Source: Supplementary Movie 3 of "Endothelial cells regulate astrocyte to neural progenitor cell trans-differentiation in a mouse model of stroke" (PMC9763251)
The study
The authors expose cultured brain endothelial cells to oxygen-glucose deprivation to mimic stroke, collect the microvesicles they release, add these to cultured astrocytes, and test whether the identity and activity of the astrocytes change. They also work in mouse stroke models.

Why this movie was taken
It is one of a set of calcium recordings that compares vesicle-treated astrocytes, primary neurons and control astrocytes. This one shows the control astrocytes; the paper's astrocyte cultures are primary cells, prepared as standard from newborn rat cortex. They were transduced with an AAV carrying the calcium sensor GCaMP6s (brighter when calcium rises) under the neuronal promoter hSyn, 5 days before imaging. Single greyscale panel, widefield, on an ImageXpress micro-confocal system; the stated acquisition rate is 10 Hz. The file has 601 frames. No clock or scale bar is printed.

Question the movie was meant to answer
Is there any calcium activity in control astrocytes carrying this sensor, and if so, in which cells and with what time course?

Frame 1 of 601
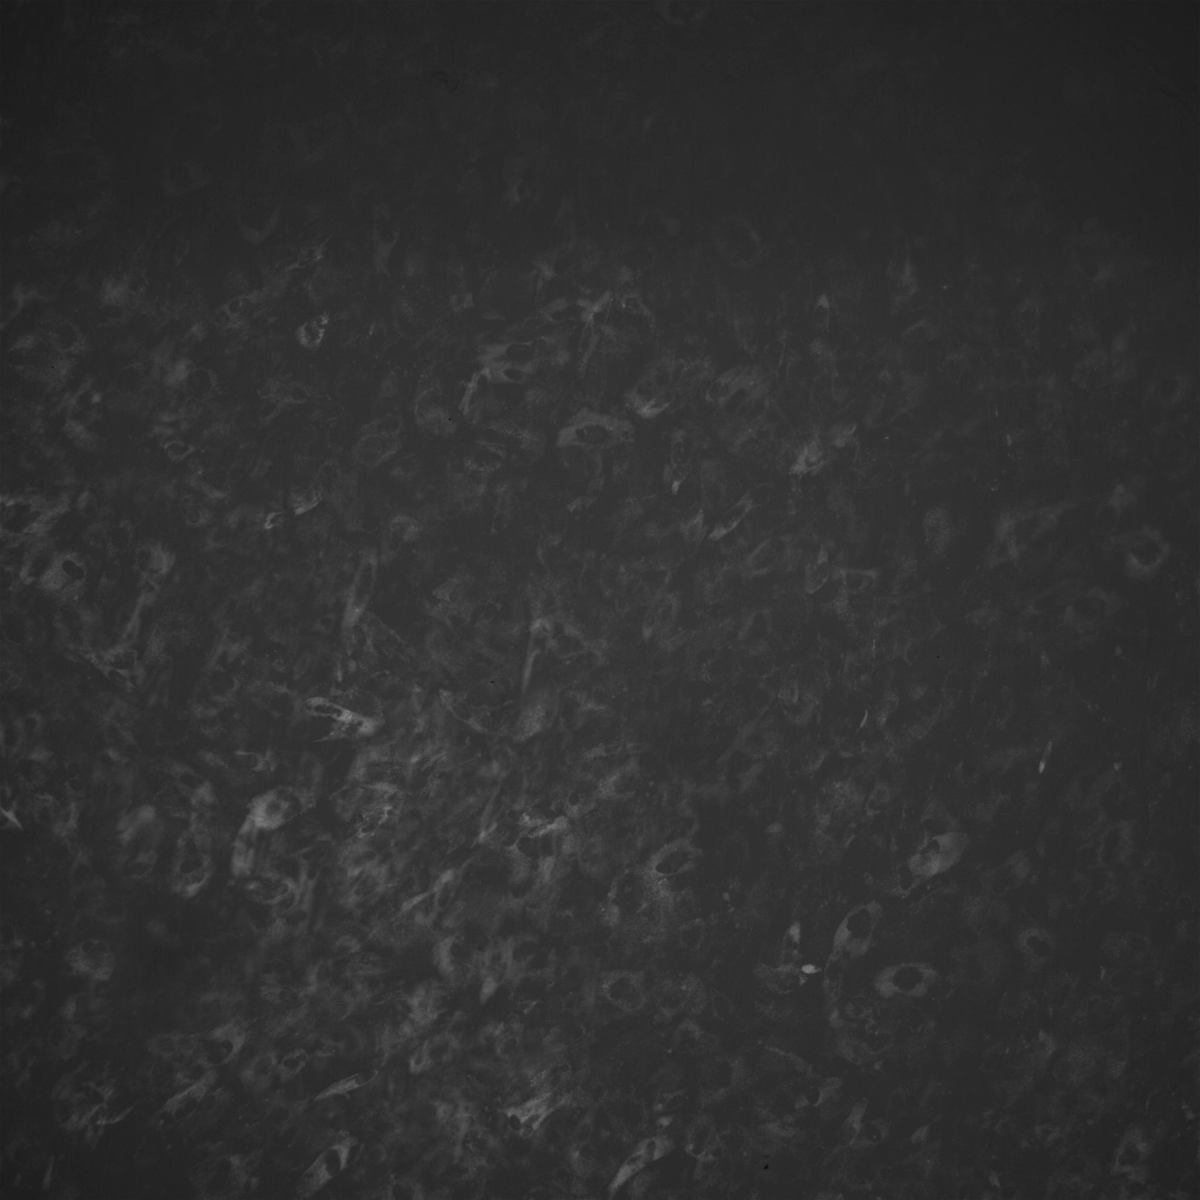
This culture is a crowded layer of cortical astrocytes, and many glow dimly at rest. The glow is granular, fills the cytoplasm of broad, flat cells and narrower spindle-shaped ones, and leaves an oval dark nucleus in many. GCaMP6s that is largely kept out of the nucleus would look like this, but so would autofluorescence from mitochondrial flavins and lysosomes. hSyn is meant to be neuron-selective, and in one mixed hippocampal culture a lentiviral synapsin promoter gave no detectable reporter in GFAP-positive glia (PMC6181963). Autofluorescence may therefore be as large a part of this glow as leaky sensor expression. I see no obvious neuronal somata with fine branching neurites, although shape alone cannot exclude a few.

In other work, astrocytes raise calcium mainly when receptors such as those for ATP or glutamate drive IP3 production and release from the endoplasmic reticulum. These rises last seconds to tens of seconds and can pass between neighbours through gap junctions and released ATP. Firing neurons instead admit calcium through voltage-gated channels, giving abrupt onsets that are often synchronous across a network. The recording tests which pattern, if any, untreated astrocytes show.

A single moment cannot tell low resting calcium from little sensor. The few brighter cells could hold more sensor or more natural fluorophore, and the small intense body beside a ring-shaped cell may be a rounded cell or debris. Only change over time can separate expression from activity.

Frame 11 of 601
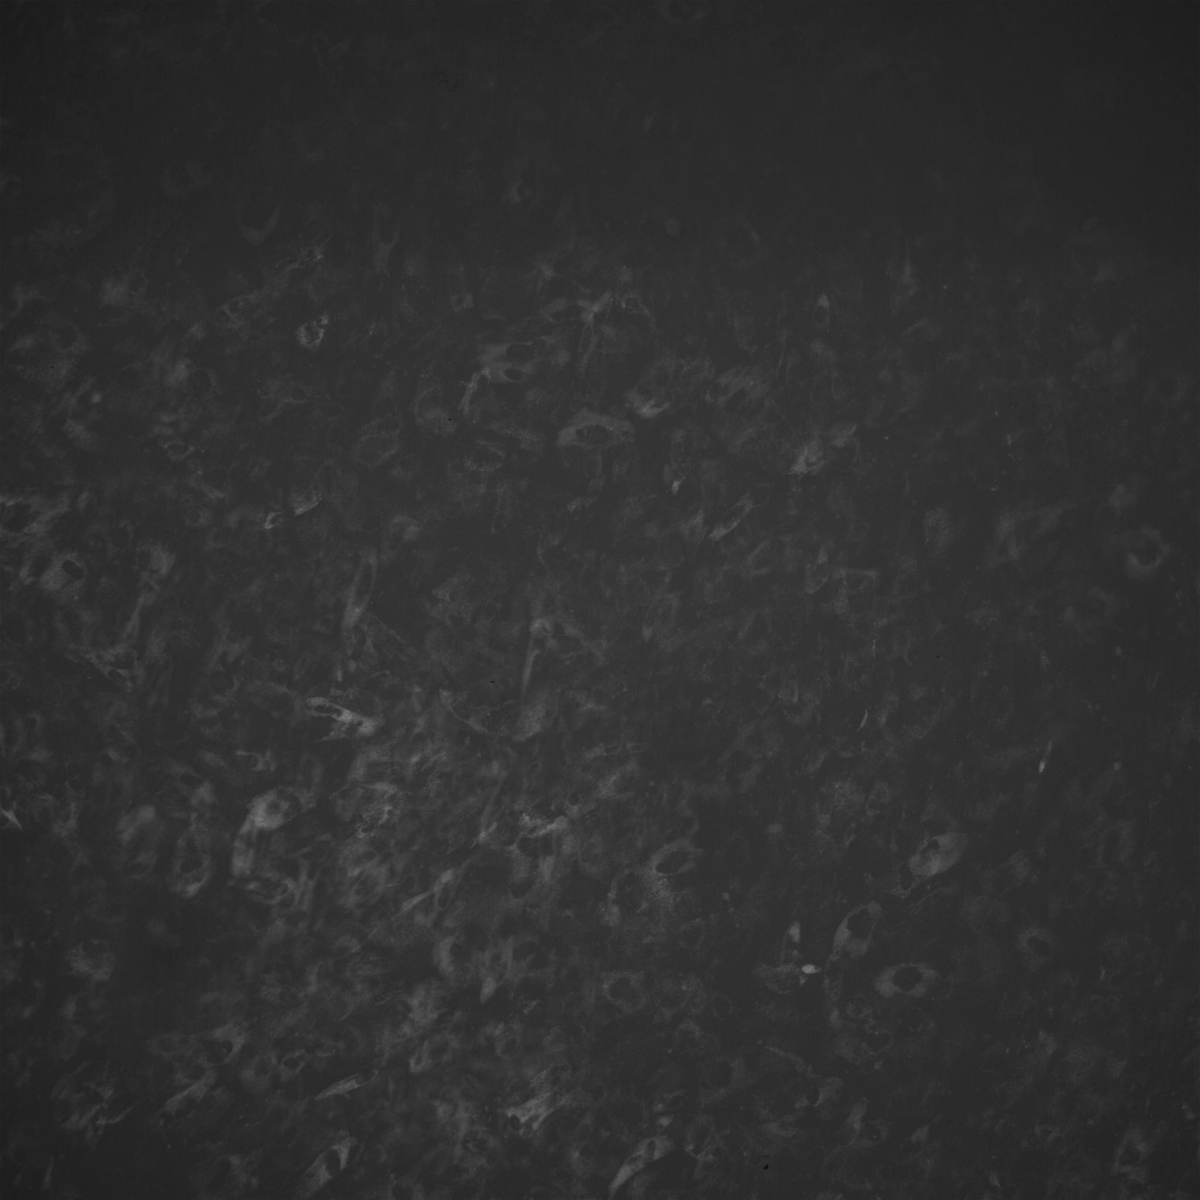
The astrocytes show no calcium rise over this short interval. No cell brightens against its neighbours, and the brighter spindle-shaped and ring-shaped cells keep their rank. That favours the idea that their brightness reflects how much fluorophore they hold, whether GCaMP6s or natural fluorescence, though a steadily raised calcium level would look the same. The small intense body only fades with them, so it gives no sign of firing.

Bright and faint cells alike have already lost about a tenth of the glow that sets them off from their surroundings. A shared, proportional loss this early fits bleaching better than calcium being pumped out of individual cells. The dark margin of the layer brightens meanwhile because the file holds its average brightness constant, so the real loss is probably larger and this rise is not calcium.

If the stated rate applies, only about a second or less has passed. A strong, abrupt, network-wide rise of the neuronal kind should have shown if one had begun in cells that hold the sensor, but slow IP3-driven astrocyte signals can be many seconds apart, so this silence says little about them yet.

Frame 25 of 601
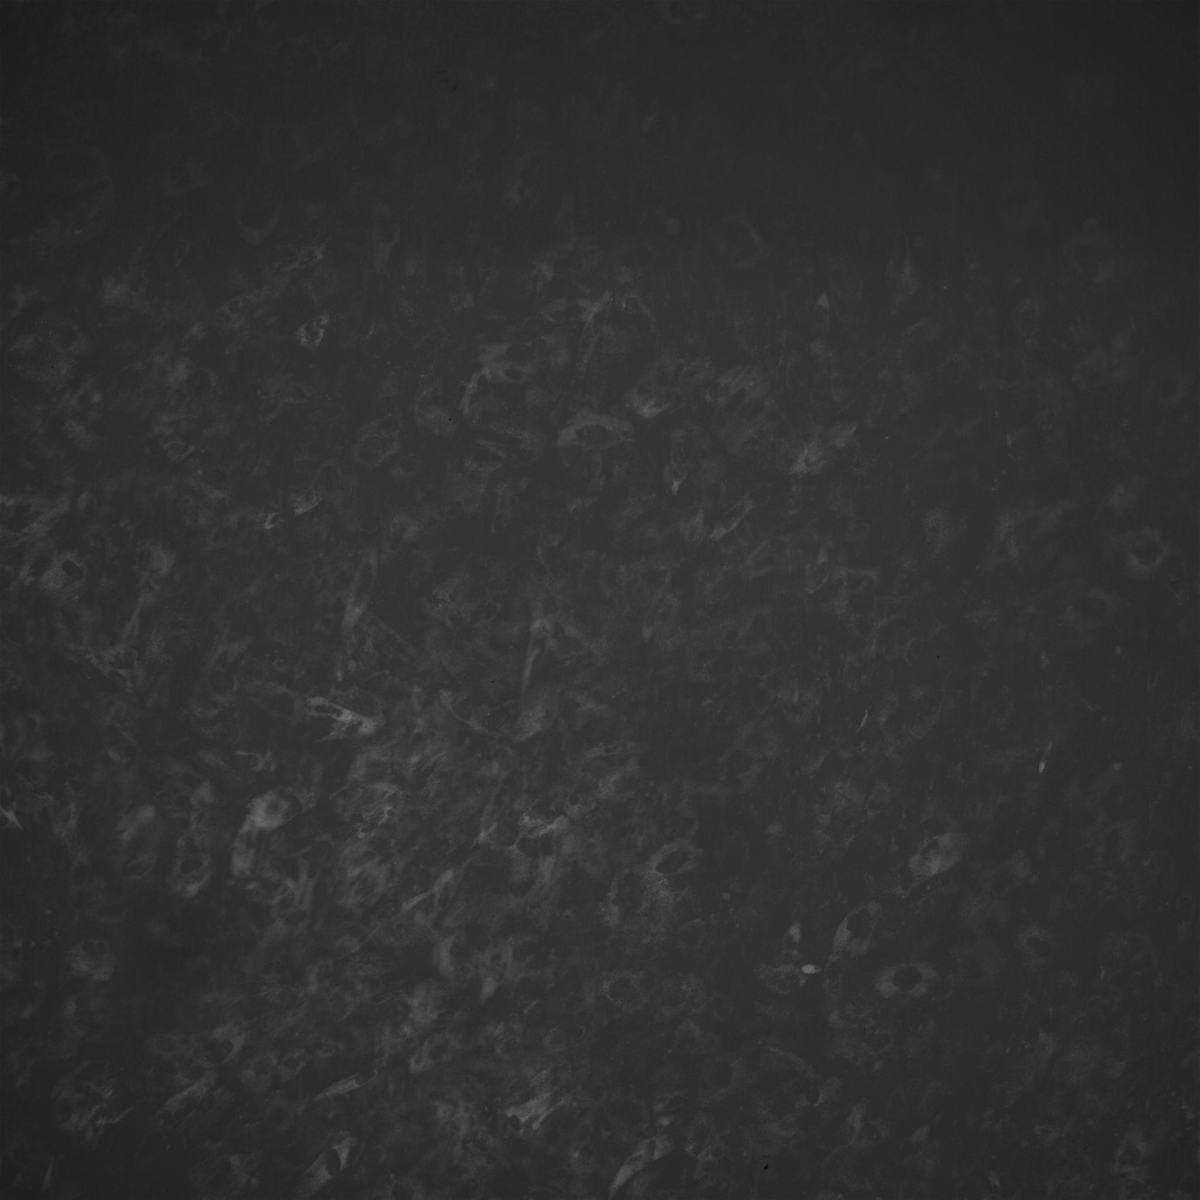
The astrocytes still show no calcium rise: no cell or group of neighbours stands out from the layer, and no wave passes between them. The brighter spindle-shaped and ring-shaped cells keep the same outlines and relative brightness, even in the crowded region where the glow is strongest. This adds a little support to the view that they simply hold more fluorophore.

Bright and faint cells go on fading in proportion, and have now lost about a fifth of their starting contrast. Calcium clearance would have to run at the same fractional rate in every cell to do this, so bleaching still explains it better.

GCaMP6s is known to release calcium slowly, with its signal outlasting a burst of neuronal firing by around a second. A strong burst in sensor-bearing cells during this interval should therefore have left a visible glow, and none appears. Small rises confined to fine processes could be missed in this dim widefield view, and probably only a second or two has passed since the start, still too short to rule out slow astrocyte signals.

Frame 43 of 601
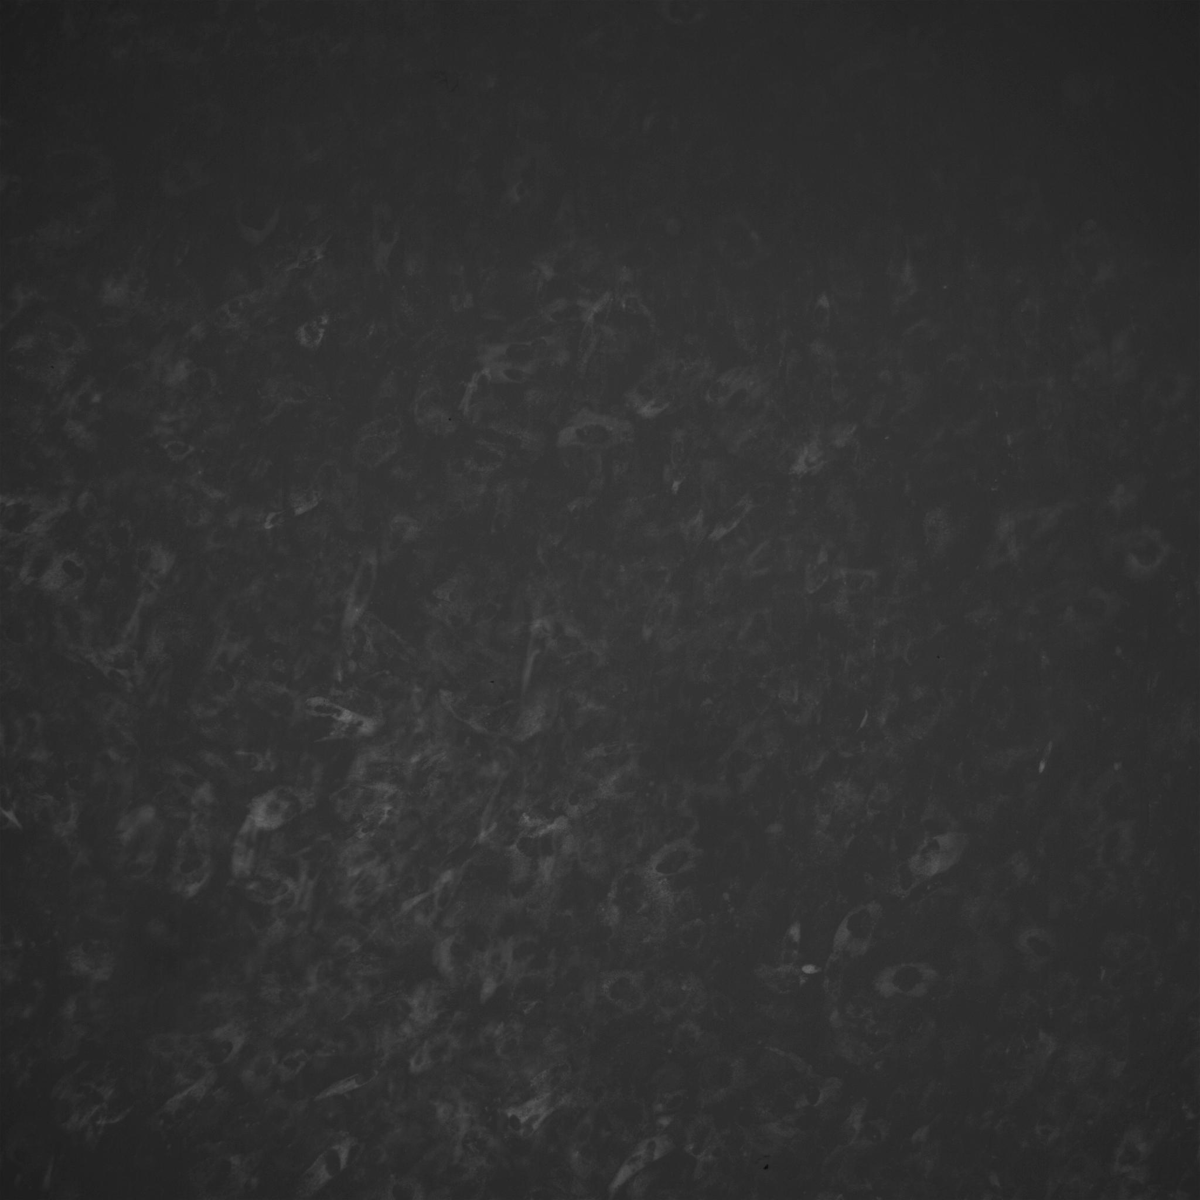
The astrocytes show no calcium rise in this interval. No soma or process brightens and decays, and no signal passes between neighbours, even in the crowded region where the glow is brightest. The ring-shaped and spindle-shaped cells keep their outlines and their rank, which again fits differences in fluorophore content.

The smooth fading continues across bright and faint cells alike, and they have now lost more than a quarter of their starting contrast. Calcium clearance would be expected to differ from cell to cell, so bleaching of the sensor, of autofluorescence or of both remains the likelier cause.

Only about two to four seconds have probably passed since the start. Repeated, strong network bursts at short intervals now look less likely in any cell that carries the sensor, but sparse firing or an occasional IP3-driven astrocyte rise could still appear later. The quiet also does not show that these cells cannot respond, because no stimulus is known to have been given.

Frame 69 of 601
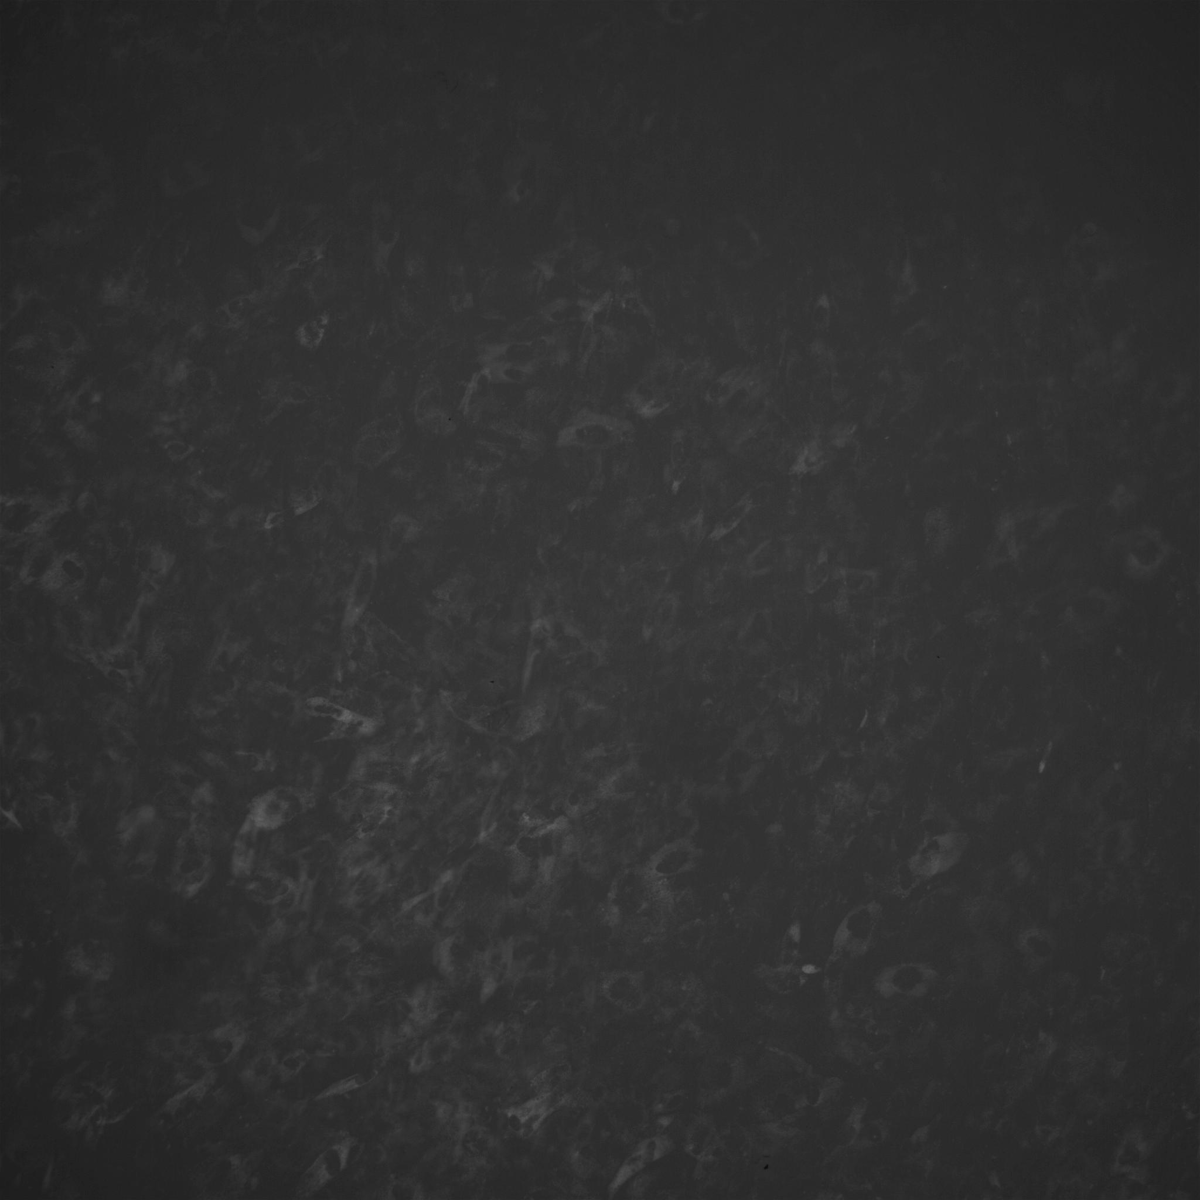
The astrocytes still show no calcium rise. In none of them, including the brighter spindle-shaped and ring-shaped cells of the crowded region, does the glow rise and fall against its neighbours, and the small intense body only fades as they do. The shared loss now exceeds a third of the starting contrast without favouring any cell, so bleaching is still its likeliest cause.

Underneath, calcium pumps in the endoplasmic reticulum and plasma membrane are probably balancing the slow leak into the cytosol, with no large IP3-driven release to upset that balance. The movie cannot show this balance directly, and small local releases in thin processes, or any release in a cell without sensor, could go unseen.

About 3.5 to 7 seconds have probably passed since the start. In cultured rat hippocampal astrocytes, the few cells that oscillate repeatedly do so at tens of millihertz, or once every several tens of seconds (PMC9856934), so this quiet is not unusual for them. It weighs more against frequent neuron-like bursting than against astrocyte signalling.

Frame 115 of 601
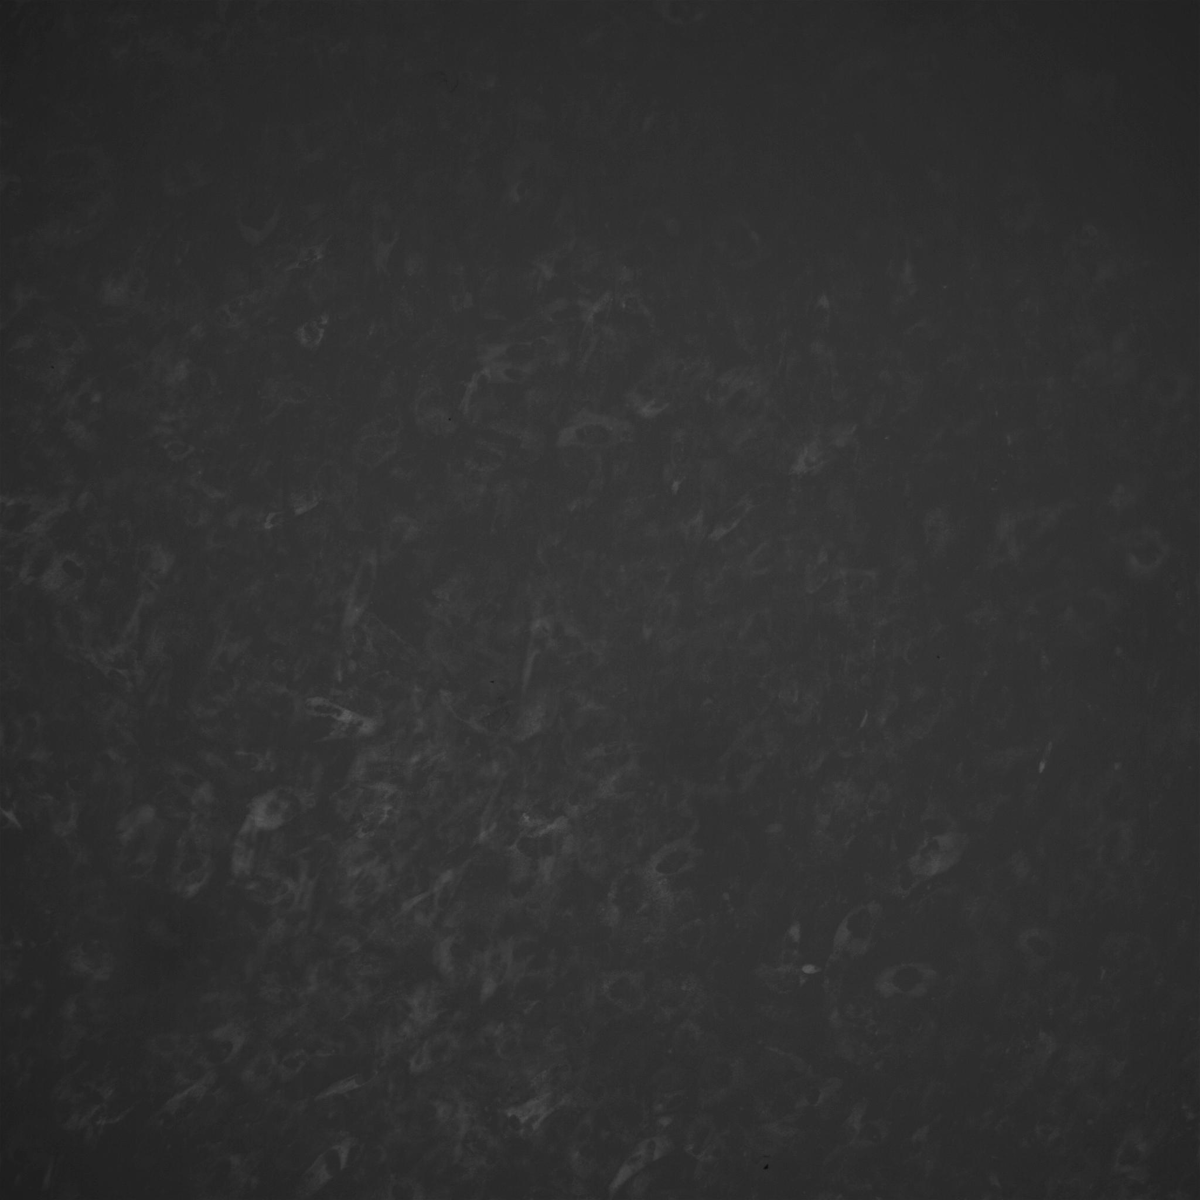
The astrocytes show no calcium rise over this longer stretch either. No soma, process or group of neighbours brightens and then recovers. The ring-shaped and spindle-shaped cells of the crowded region only fade smoothly, keeping their outlines and rank.

Almost half of the cells' starting contrast is now gone, and bright and faint cells have lost nearly the same fraction. That is what bleaching predicts. A layer-wide calcium rise before recording, now slowly settling, could look similar, but the lack of cell-to-cell differences makes it less likely. The dark, weakly labelled margin has grown brighter instead, as expected when the file keeps its average brightness constant.

One small bright speck in the crowded region, about a third of a nucleus wide and still until now, begins to travel in a nearly straight line toward a neighbouring crescent-shaped cell. It could be a motile vesicle or organelle, or a loose particle on the layer. Its own brightness does not rise, so it is movement and not a calcium signal.

Roughly 6 to 11 seconds have probably passed since the start. An IP3-driven rise lasting several seconds could have fitted into this window, but the quiet counts against one only in cells that carry enough sensor.

